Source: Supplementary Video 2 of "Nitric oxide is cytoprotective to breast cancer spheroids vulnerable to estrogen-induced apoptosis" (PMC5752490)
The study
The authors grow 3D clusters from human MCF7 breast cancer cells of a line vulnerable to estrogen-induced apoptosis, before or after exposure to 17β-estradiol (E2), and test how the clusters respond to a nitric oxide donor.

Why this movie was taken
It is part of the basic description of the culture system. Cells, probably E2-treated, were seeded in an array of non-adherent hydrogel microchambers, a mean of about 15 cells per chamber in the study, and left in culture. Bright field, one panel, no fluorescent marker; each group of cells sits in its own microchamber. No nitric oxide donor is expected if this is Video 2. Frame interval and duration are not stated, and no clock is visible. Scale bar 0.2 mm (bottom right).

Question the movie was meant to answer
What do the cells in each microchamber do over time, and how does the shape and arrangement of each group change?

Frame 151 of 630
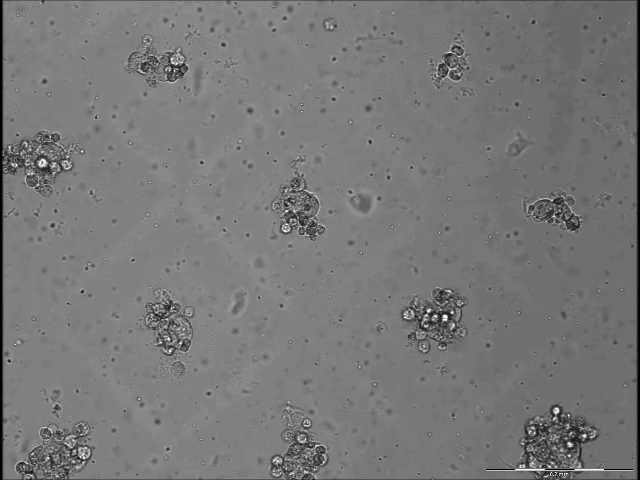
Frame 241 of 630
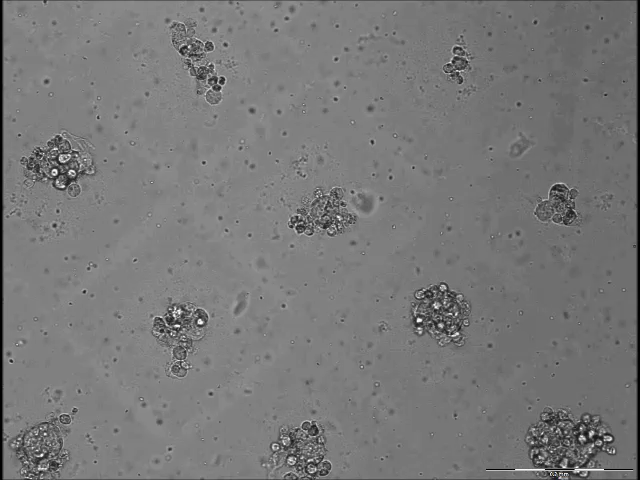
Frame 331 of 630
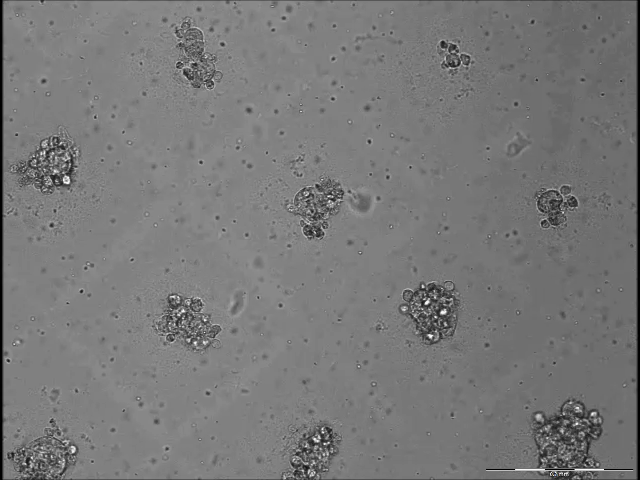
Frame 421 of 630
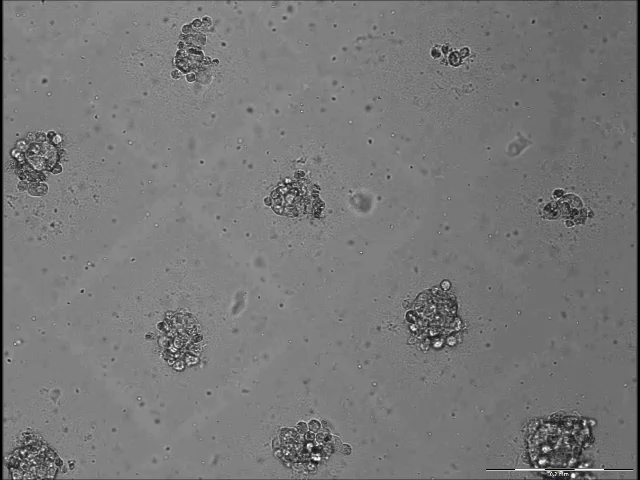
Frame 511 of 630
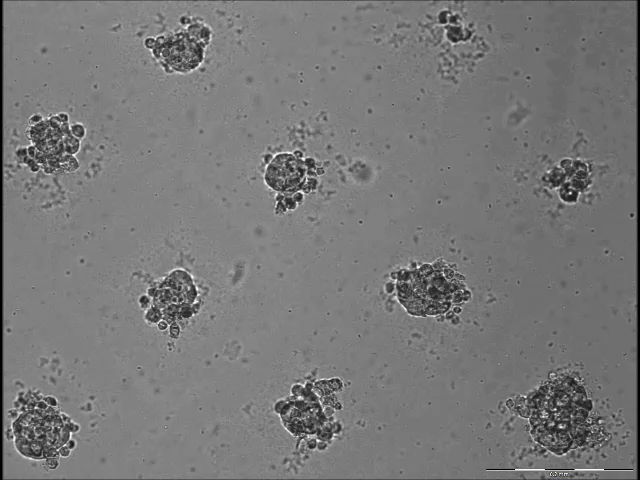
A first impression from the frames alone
Compaction starts as local smooth domes beside cells that stay round, and one group holds two domes at once. Seen: in the frame 103 exposure the central group already has one large smooth-edged body next to separate round cells, and the group right of and below the centre has two such domes. By frames 361-395 this second group presents one broad smooth face with round cells along its edge, and the central group keeps a core with outer cells to the end. Known: E-cadherin junctions and actomyosin tension drive compaction in many epithelial aggregates. Inference: compaction may nucleate locally, and separate cores may then coalesce and recruit cells, rather than the whole group tightening evenly. Unequal adhesion, tension or viability among cells of one line could cause this. Turning can hide or reveal domes, and a dome could also be a swollen cell, a cell-in-cell body or a fluid-filled structure.

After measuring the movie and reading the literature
Breast cancer clusters tighten in patches first
In one movie of loose breast cancer cells gathering in tiny wells, smooth-edged lumps appear beside cells that stay round, and one group shows two lumps at once; the paper's own figure shows a single such lump, and another lab had described several MCF-7 clusters gathering into one.

No test available here shows what is inside the smooth lumps: the movie has no nuclear, membrane or viability label and one focal plane. The texture comparison did not separate lumps from single cells or from a swollen body, and an automatic arc detector failed its control. The case rests on size and appearance.

The movie shows loose MCF7 cells gathering in non-adherent wells. It contains 21 different images, each held for 30 frames, so the cited frames around 103 are one exposure. In it, I measured smooth bodies in 2 of the 6 groups enlarged: one in the central group, about 40 um across, and two at once in the group below and right, about 44 and 40 um, with round cells between them. Two more groups show a smooth body by eye; the leftmost, which the first reader named, shows one clearly only later. Hand-picked single cells measure 16-20 um, in line with the paper's E2-treated volume, although automatic sizing did not reproduce a difference from the other movie.

The likeliest reading, about 70%, is local compaction: neighbouring cells adhere into a smooth patch while others stay round. A swollen or cell-in-cell body near the lower-left group looks different, a clear shell around one inner body, but that rival is made less likely only by eye. Merging of the two domes was seen 0 of 1 times; in the next exposure the group has turned and bright cells cover it. They may also be one body joined out of plane. Adhesion, tension or viability as cause is untested.

In s008, probably untreated cells, all 3 enlarged groups pass through lobed forms to a largely single smooth body. Lobed forms are therefore not special to E2 treatment. Against a clean contrast, one of those groups shows a separate lump again at the end and others keep some attached round cells.

Fig 2A, E2 row at 8 h, already shows one dome among round cells, with a core and attached cells later; the text read does not discuss local starts or two cores. The nearest known result, PMC7847029, reports MCF-7 cells at 15-20 per micro-well forming several small clusters that gather into one. Round cells left at spheroid borders were traced to lost adhesion molecules in colon cancer lines (PMC5773514). What remains new is one sighting of two domes in one group.

The sight is real, the reading plausible, and its core known. Nuclear and membrane labels with z-stacks every 15 minutes through the first day would settle it.

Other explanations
(1) Swollen or cell-in-cell body, about 18%: a real example sits beside the lower-left group in exp 4-6, a clear shell about 38 um across (read by eye) around one compact inner body. For: similar overall size; texture SD overlaps (shell 0.098-0.101, domes 0.094-0.125). Against: by eye the domes are grainy to the rim with no single inner body. (2) Fluid-filled cavity, about 7%: against, grainy interior and the paper's statement of no cavities, but no section of a day-one group exists. (3) All cells compact evenly and round cells merely lie in another plane, about 5% as the whole story: against, sharply focused round cells touch the dome rim. Turning does account for domes coming and going between exposures. Separate question, not excluded, about 25%: the two domes are one folded body joined out of plane.

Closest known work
Nearest: PMC7847029 (opened in passages): MCF-7 LifeAct cells, about 15-20 per non-adherent micro-well, formed several small clusters within 3 h that progressively gathered into one main compact cluster. Same: cell line, cell number, several clusters then one. Differs: other well type, 3 h at 10 s interval, no E2 apoptosis model; smooth domes beside round cells not described in the passages read. What is left as new is only the appearance of two smooth domes in one E2-treated group, seen once. Others: PMC5773514 (opened in passages): a few colon cancer cells stay round at the border of compact spheroids; SW620 lacked E-cadherin, DLD-1 alpha-catenin; same look, different cells, four days. PMC7370299 (opened in passages): ovarian aggregates contract, Nectin-4 dependent; summed aggregate area only. PMC8358442 (opened in passages): early ovarian spheroids coalesce and take up cells, mature ones do not coalesce. PMC6023212 (opened in passages): cells and clusters attach to, detach from or join the main spheroid. PMC7387529 (abstract only): spheroid fusion beyond the liquid-drop model. PMC4426301 could not be opened.

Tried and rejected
Results that went against or did not help the reading: an automatic arc detector for large smooth outlines failed its control, scoring 90-125 degrees in exposure 1 for these five groups, where only separate cells are expected, the same range as most later exposures; for the below-right group exp 4 scored 120, against 105-110 in exp 1-2, and for the central group 105, against 125 in exp 1, so it does not support the domes. Texture SD overlapped among domes (0.115-0.119), single cells (0.068-0.144) and the clear-shelled body, and inner-outer texture was uninformative. Automatic circle fitting took debris and inner features as cells and gave 12.2 um in both movies; it failed to show the larger E2-treated cells the paper reports, so identity as Video 2 rests on five hand-picked cells and general appearance. The exp 4 ghost circle in a check was misplaced and is not used; the exp 5 one was off centre. I made no cell count before and after, so whether the domes' volume fits the cells lost from view is untested. Fig 2A panels were not matched to this field.

